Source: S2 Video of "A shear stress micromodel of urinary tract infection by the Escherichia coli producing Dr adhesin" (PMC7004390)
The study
The authors pass GFP-expressing E. coli through a parallel plate flow chamber over human bladder T24 cells or type IV collagen, and study how fluid shear stress affects adherence through Dr fimbriae. DAF, on T24 cells, and type IV collagen are receptors for these fimbriae.

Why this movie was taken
It shows the control conditions. Four labelled panels: (A, top left) Dr+ bacteria, plastic tissue culture dish passivated with flowing medium; (B, bottom left) Dr+ bacteria, T24 cells incubated with anti-DAF antibodies; (C, top right) Dr- bacteria (stop codon in draE, no fimbriae), type IV collagen at 20 μg/ml; (D, bottom right) Dr- bacteria, T24 cells. Green is bacterial GFP fluorescence, 10x objective. Exposure was chosen so that floating bacteria blur and surface-bound ones appear as spots. Shear stress 0.01 pN/μm², 20 min, played 100-fold accelerated; no clock printed. Scale bars 50 μm. The first frame of some panels looks unlike the last; the paper does not explain this.

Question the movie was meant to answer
How do the bacteria behave at the surface in each condition, and do any become bound during the flow?

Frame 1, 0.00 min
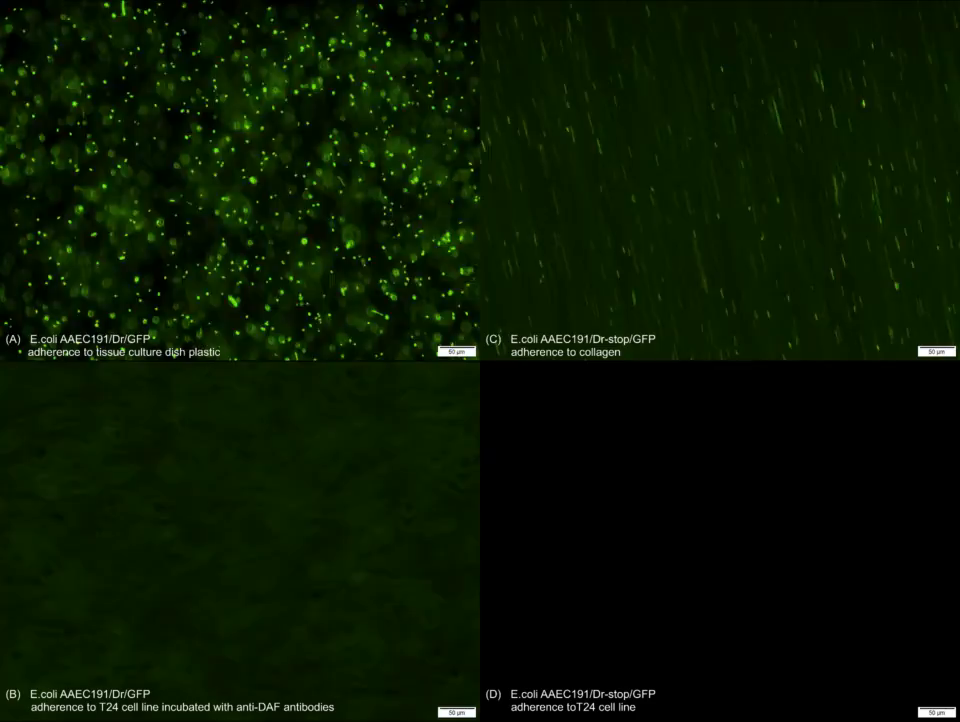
Dr fimbriae are surface polymers of the DraE adhesin, which E. coli uses to hold onto bladder epithelium against urine flow. DraE binds DAF on the epithelial membrane and type IV collagen, a basement-membrane protein. Each control removes one side of this bond: passivated plastic offers no specific receptor, anti-DAF antibodies should block the receptor on T24 cells, and the draE stop codon leaves bacteria without fimbriae on collagen or T24 cells. The test is whether any GFP-expressing bacterium still arrests under gentle shear.

On collagen, the Dr- bacteria are being carried by the flow: they form parallel streaks because they move during the exposure. Over antibody-treated T24 cells, there is only a faint, uneven haze with no distinct spots, consistent with bacteria passing unbound, though some may be cell autofluorescence. On plastic, many Dr+ bacteria are sharp spots among out-of-focus discs, so they lie at several depths and are barely moving. They have probably settled or are drifting before full flow; a single frame cannot distinguish resting from nonspecific binding. The Dr-/T24 panel is black, so either bacteria have not arrived or no image was recorded yet; it is not yet evidence of failed adhesion.

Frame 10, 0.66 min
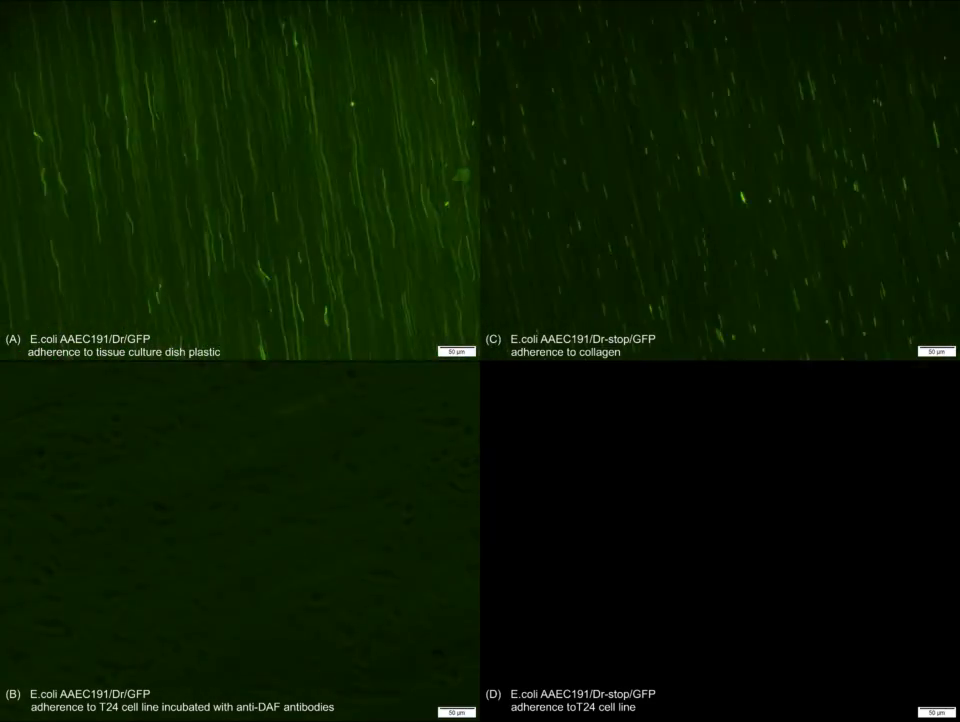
On passivated plastic, the Dr+ bacteria are now swept along by the flow, so almost all of the sharp spots seen earlier were not firmly bound. Within about 0.3 min the spots give way to short, then long, parallel streaks, and a bright clump is carried farther between each pair of frames, so flow is starting up or strengthening. Most bacteria cannot be followed between frames, so settled cells may have been set moving or washed away and replaced. Fimbriae alone do not hold most bacteria here without a specific receptor. Two small spots do keep exactly the same places from 0.00 min onward, so these rare bacteria were already attached, probably nonspecifically, before the flow rose. The waviness of many streaks may reflect tumbling or swimming during transport.

On collagen, Dr- bacteria still streak, though their traces are somewhat shorter, suggesting slower transport or travel nearer the wall, where fluid moves more slowly. Over antibody-treated T24 cells, the patchy haze becomes even and slightly brighter, so faint dark T24 cell bodies show through it; this fits suspended bacteria smeared out by flow, with none bound. The Dr-/T24 panel remains black and uninformative.

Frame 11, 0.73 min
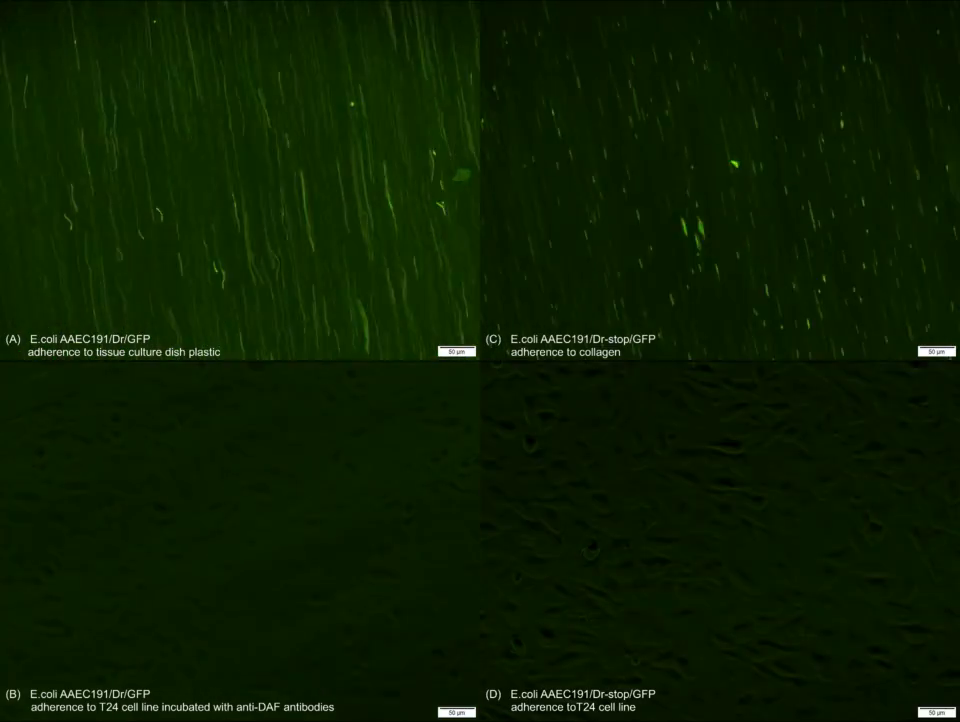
The Dr-/T24 control can now be read: a layer of spread, mostly elongated T24 cells appears at once across the whole panel, with no bright bacterial spots on it. Because the epithelial cells themselves were missing before, the earlier blackness was most likely absent recording or illumination rather than a delay in bacterial arrival. The cells show only as faint edges and dark bodies, perhaps from stray light, autofluorescence or the glow of bacteria suspended above them. No fimbria-independent binding is visible, as expected without DraE to engage DAF, but one early view cannot show how many bacteria have reached the cells.

On plastic, Dr+ bacteria keep streaming past while the two attached spots hold their places, so nonspecific attachment remains rare. On collagen, Dr- bacteria still streak; the few larger bright bodies are in new positions, so they are probably passing clumps. Antibody-treated T24 cells still carry no distinct bound bacteria.

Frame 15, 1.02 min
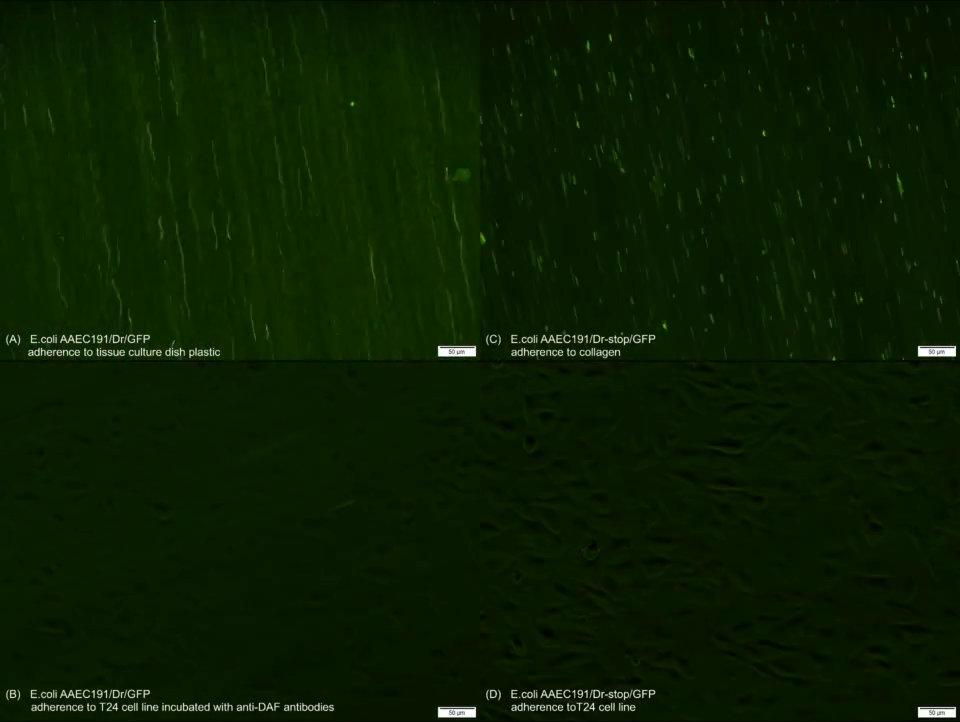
On plastic, Dr+ bacteria keep moving with the flow and do not build up on the surface. Fewer distinct streaks cross the focal plane than at 0.73 min, possibly because loosely settled bacteria are being cleared or because fewer are now arriving. The two arrested spots hold their places, so their attachment withstands this shear. Roughly 40 µm upstream of the larger stationary body, one or more small bright objects linger, shifting by a few micrometres, until 0.95 min, and that place is empty by 1.02 min. This may be a brief nonspecific tether or slow flow ahead of the body, around which passing streaks bend, but successive bacteria pausing there could look the same.

On collagen, Dr- bacteria and clumps appear in new places each time, so transport continues without lasting capture. Over antibody-treated T24 cells, a faint short streak appears only now, probably a passing bacterium and a hint that bacteria are reaching this layer. T24 cells exposed to Dr- bacteria are unchanged, with no bound spots.

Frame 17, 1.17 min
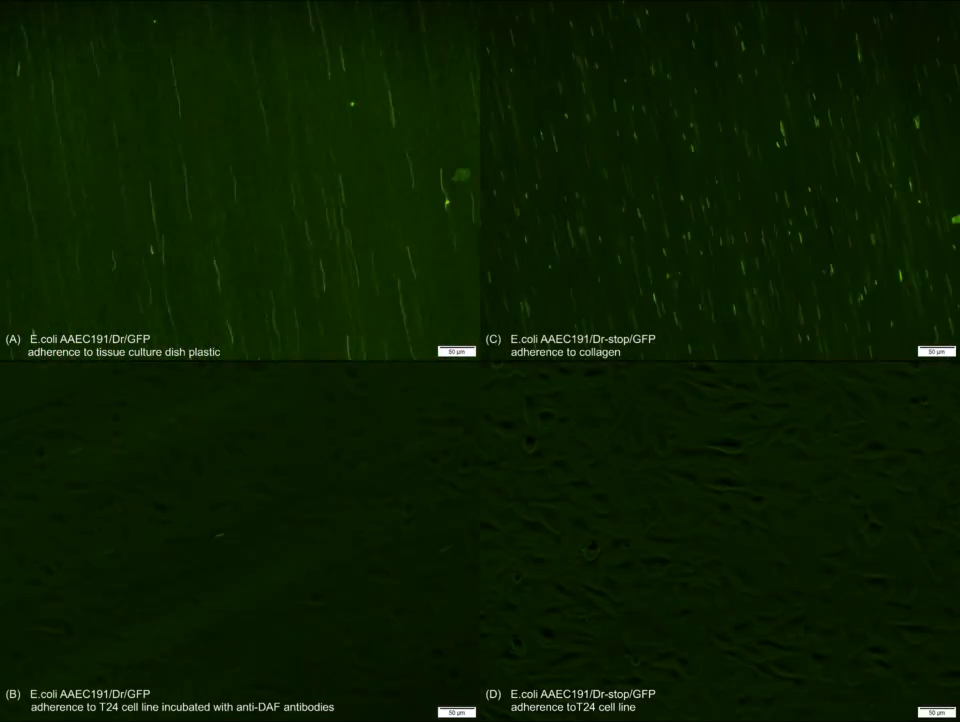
Dr+ bacteria are now clearly reaching the antibody-treated T24 cells without being held. A short, bright fleck lies in a different place at 1.02 and 1.09 min, and two are present at 1.17 min, none where an earlier one had been. These are probably single bacteria skimming the layer, which strengthens this control: failure to bind reflects more than an absence of bacteria, although arrivals are still few.

On plastic, Dr+ bacteria still stream past, and the two fixed spots, one brighter than the other, hold; nonspecific attachment is still rare. A streak with a bright end lies on the upstream side of the large body, just where objects lingered until 0.95 min. It is probably a bacterium or clump pausing and moving on within one exposure, so this place seems to slow bacteria repeatedly, but one frame cannot show capture.

On collagen, Dr- bacteria and clumps keep changing position without accumulating. T24 cells exposed to Dr- bacteria are unchanged, and with no clear passing bacteria, this control still says little about encounters.

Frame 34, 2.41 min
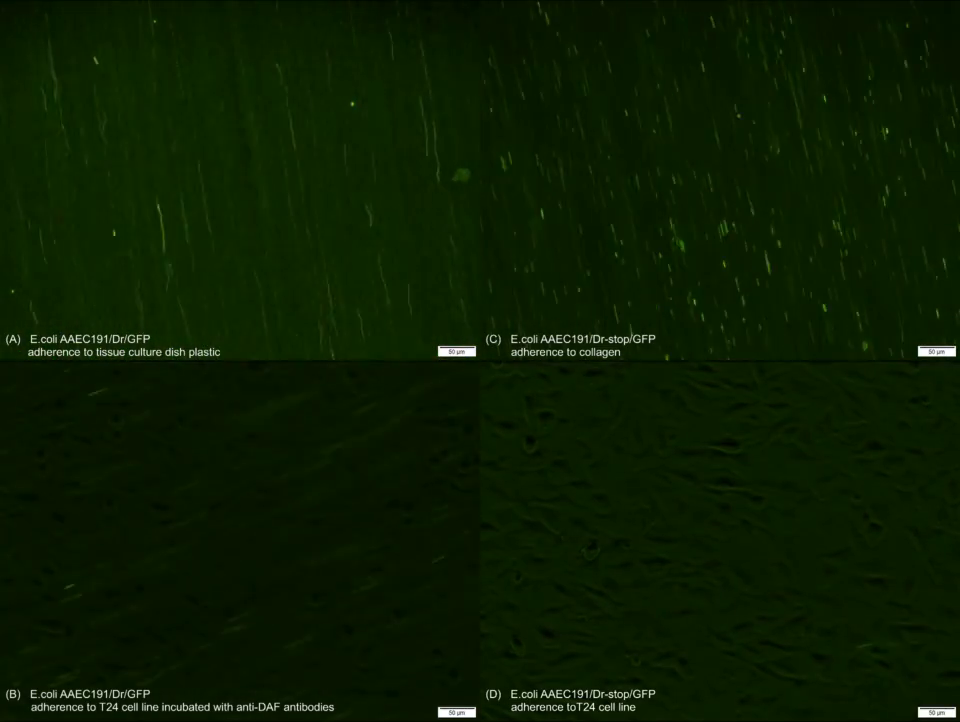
Dr+ bacteria are crossing the antibody-treated T24 cells in greater numbers, and still none is held. Few distinct bacteria appear over this layer until 2.41 min, when several parallel streaks show at once and the flecks from 1.17 min are gone. This may be the bacterial suspension arriving more fully or just a brief pulse. Either way, more bacteria are passing near the cells without arrest, as expected if the antibodies keep DraE from DAF.

On plastic, Dr+ bacteria keep streaming. The two spots present from the start hold, and a third arrests at 2.26 min and keeps its place through 2.41 min: a new attachment under flow, though still too recent to call lasting. Other compact spots appear in different places from frame to frame, so they are probably slow bacteria near the wall or brief contacts. The bright-ended streak near the large body has gone, so it was not lasting capture.

On collagen, Dr- bacteria and some larger clumps pass without accumulating. One faint fleck over the Dr-/T24 layer may be a first visible passing bacterium; no binding is seen there.

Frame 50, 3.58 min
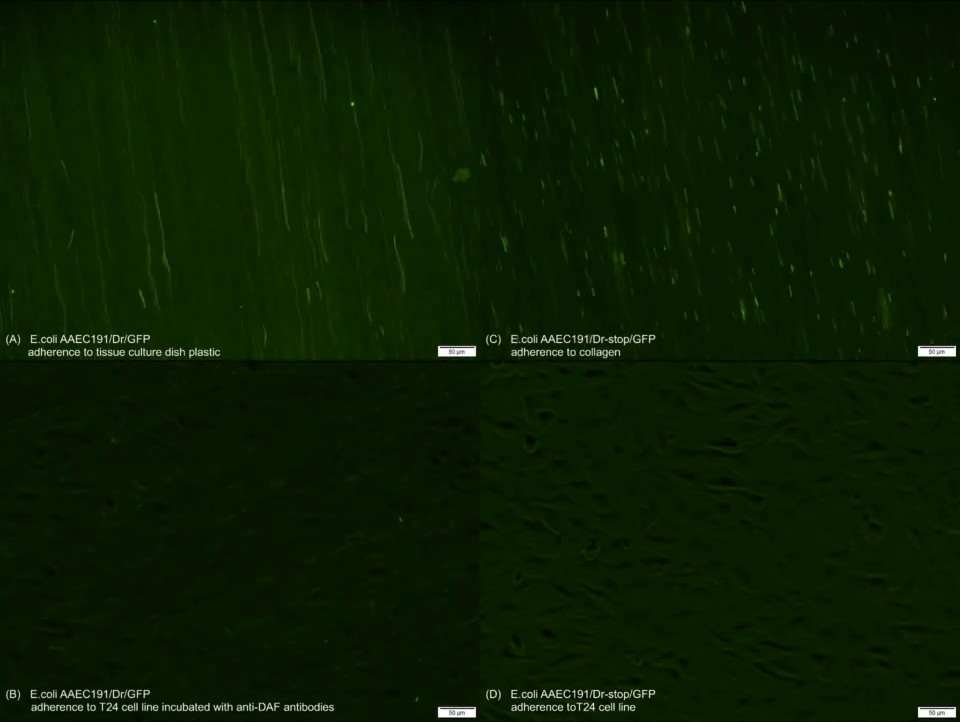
Dr+ bacteria pass the antibody-treated T24 cells in a fluctuating wave, and nearly all leave, so blocking DAF still prevents lasting capture. Streaks thin out after 2.41 min, return by 2.77 min, and become many short, compact flecks by 3.36 min, probably bacteria moving slowly close to the cells. At 3.58 min almost all are gone, so the earlier increase was not steady arrival. A few flecks remain; one keeps the same place in each frame from 3.29 to 3.58 min while its neighbours leave. It is therefore probably held for at least some 15–20 s, through a residual unblocked DAF or a nonspecific contact.

On plastic, Dr+ bacteria keep streaming. The three fixed spots hold the same places at 2.41 and 3.58 min, so attachment that has formed withstands the flow but remains rare. On collagen, Dr- bacteria and clumps keep passing without accumulating. Over Dr-/T24 cells, the earlier fleck is gone and another, at 2.99 min, does not persist, consistent with occasional unbound bacteria.

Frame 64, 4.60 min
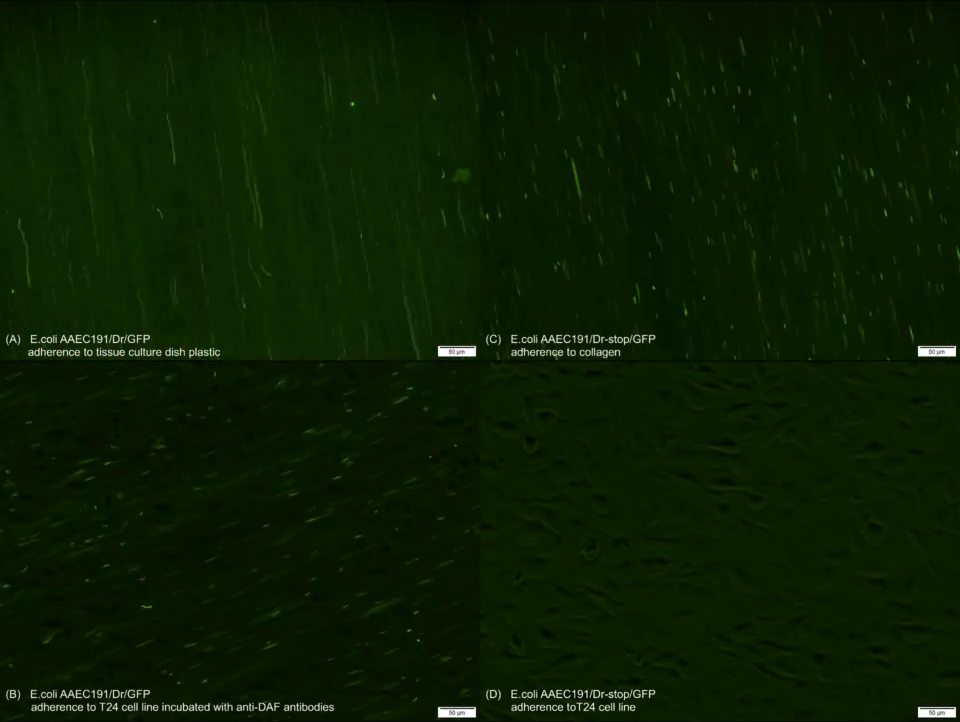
Dr+ bacteria are returning over the antibody-treated T24 cells in their densest and longest wave so far, and the first few are being captured. From a few flecks at 3.58 min, traces build by 3.87 min and many short, parallel ones continue through 4.60 min. Among them, four bodies stop between 3.94 and 4.09 min and keep their places in the following frames, including a curved rod roughly 10–15 µm long; two or three more stop by 4.53 min. The dense, slow passage close to the cells gives bacteria more chances to bond, so rare unblocked DAF molecules or nonspecific contacts can now be found. More than a hundred other traces still pass in a single frame, so the antibody block remains strong. The fluctuating supply probably reflects uneven delivery of the suspension rather than a change in the cells.

On plastic, the same three spots withstand the flow, while bright flecks seen at 4.45 min are gone by 4.60 min, so stable nonspecific attachment remains rare. On collagen, Dr- bacteria keep passing without accumulating. The Dr-/T24 layer shows no bound bacteria, but still few encounters.

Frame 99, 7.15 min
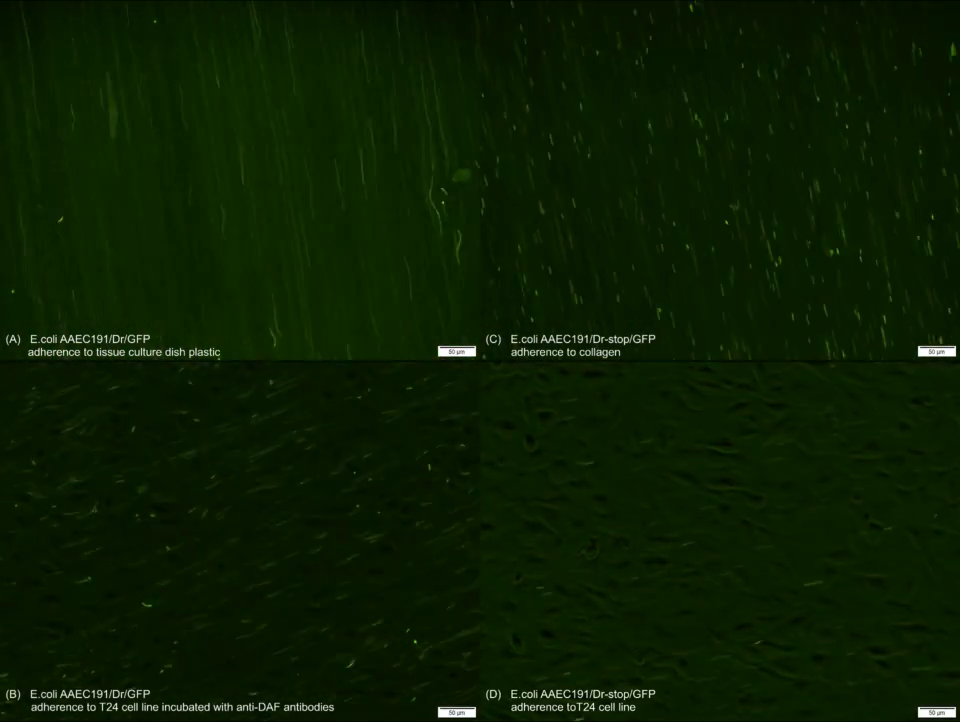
Dr+ bacteria are slowly accumulating on the antibody-treated T24 cells: about fifteen now keep fixed places, against seven or so at 4.60 min. Around them, passing bacteria still come in pulses, with many compact traces at 5.84 min, fewer at 6.28, more at 6.72 and fewer again at 7.15, so most leave. The curved rod captured near 4.0 min is still in place. The antibody block is strong but leaky: unblocked DAF or nonspecific contacts hold a small minority.

Dr- bacteria are now visibly reaching the untreated T24 cells, so this control begins to test binding. A few faint traces show by 6.72 min and several distinct short streaks by 7.15 min. Their elongation shows the bacteria are moving, as expected without fimbriae to engage DAF. Encounters are still sparse.

On plastic, Dr+ bacteria still stream past. The brightest attached spot, held since 0.00 min, is lost between 4.74 and 4.82 min, so this contact was reversible; two older spots hold, and another appears at the upstream border at 7.08 min. On collagen, Dr- bacteria and clumps keep passing without accumulating.

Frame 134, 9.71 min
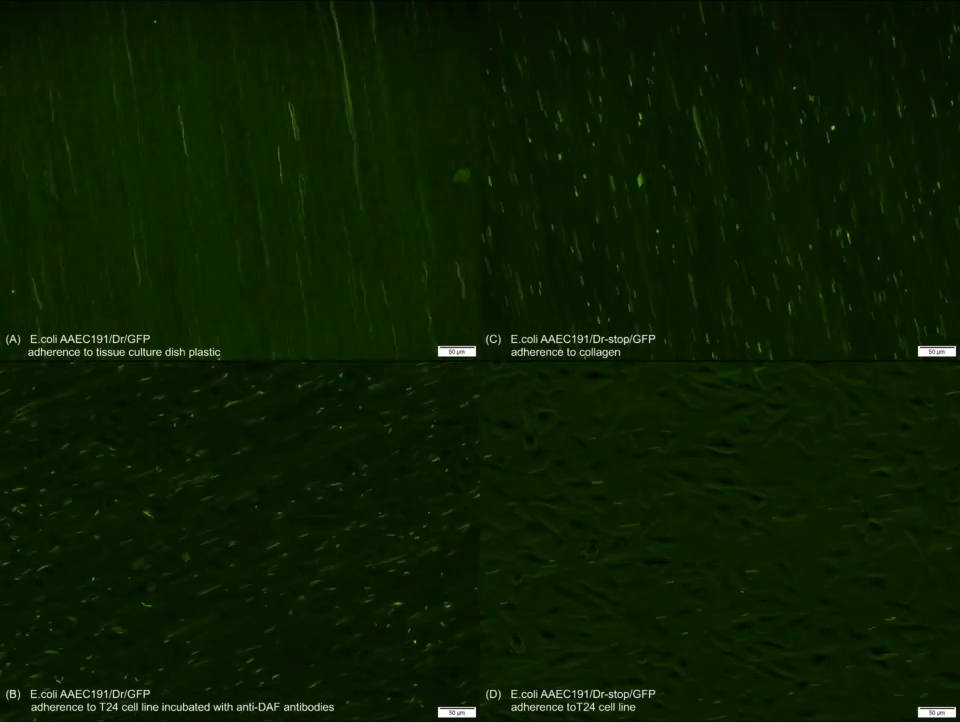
The antibody-treated T24 cells continue to gain a small held population of Dr+ bacteria, about twenty by 9.71 min, while most still pass. Some contacts fail: several bacteria stop near 7.1–7.9 min and leave within about 0.5–1.7 min, whereas the curved rod and most earlier captures keep their places. Residual unblocked DAF or nonspecific contacts, some weaker than others, could explain this range. Around them, traces are short and bright at 7.59 and 8.83 min, sparse at 9.27, then numerous and compact again. Uneven delivery alone may not explain this; fluctuating flow speed probably contributes, since slower bacteria give shorter, brighter traces.

On plastic, compact bacteria stand about 40 µm upstream of the large body at 7.15, 7.59 and 8.03 min, but the place is empty in most frames between, so different bacteria probably pause there in turn rather than one staying tethered. Two older spots still hold, as does the one at the upstream border. Dr- bacteria keep passing over collagen, with no evident accumulation, and sparsely over T24 cells, where none is visibly bound.

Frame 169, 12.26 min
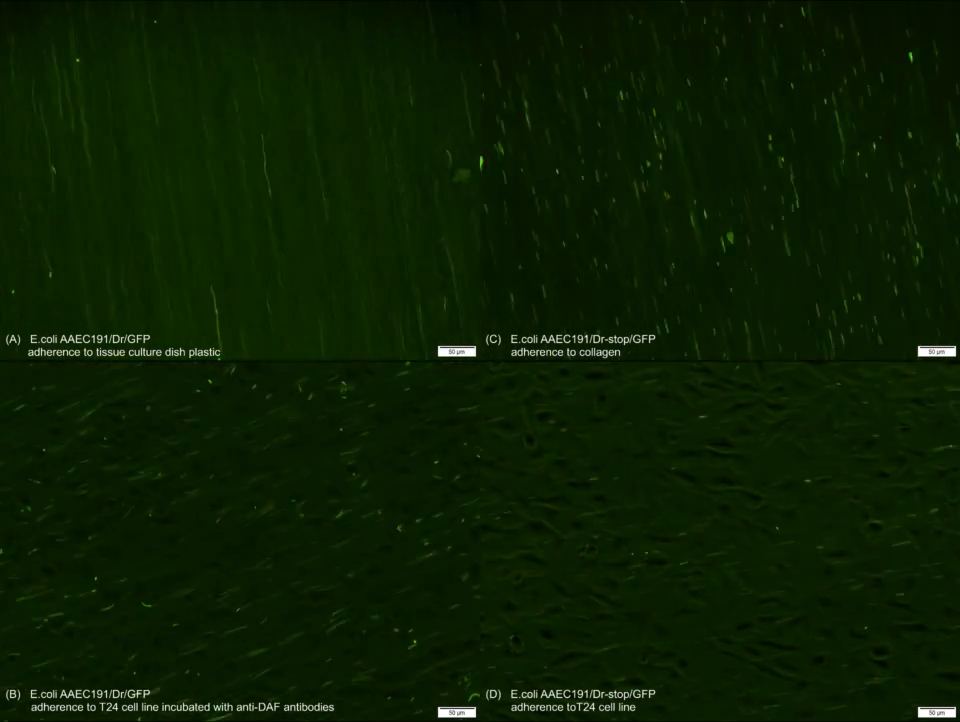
The antibody block still lets nearly all Dr+ bacteria pass over the T24 cells, but the held minority keeps growing slowly, to somewhat over twenty by 12.26 min. Most of those held at 9.71 min keep their places, and a few more stop between 10.9 and 12.0 min. A curved GFP-bright body arrives at the downstream edge of the view at 10.95 min and stays through 12.26. About 20 µm of it is visible and it continues out of view, too long for an ordinary single E. coli, so it is probably a chain, small clump or filamentous cell, which could make several weak contacts at once, through unblocked DAF or nonspecifically. Around it, traces lengthen and fade at 10.95–11.39 min, shorten at 11.82, then lengthen again, consistent with fluctuating flow.

On plastic, three fixed spots hold; other bacteria stream past. On collagen, Dr- bacteria and clumps keep changing position without accumulating. Over T24 cells, a few Dr- bacteria are compact spots at 12.26 min, but one frame cannot separate slow passage from contact.

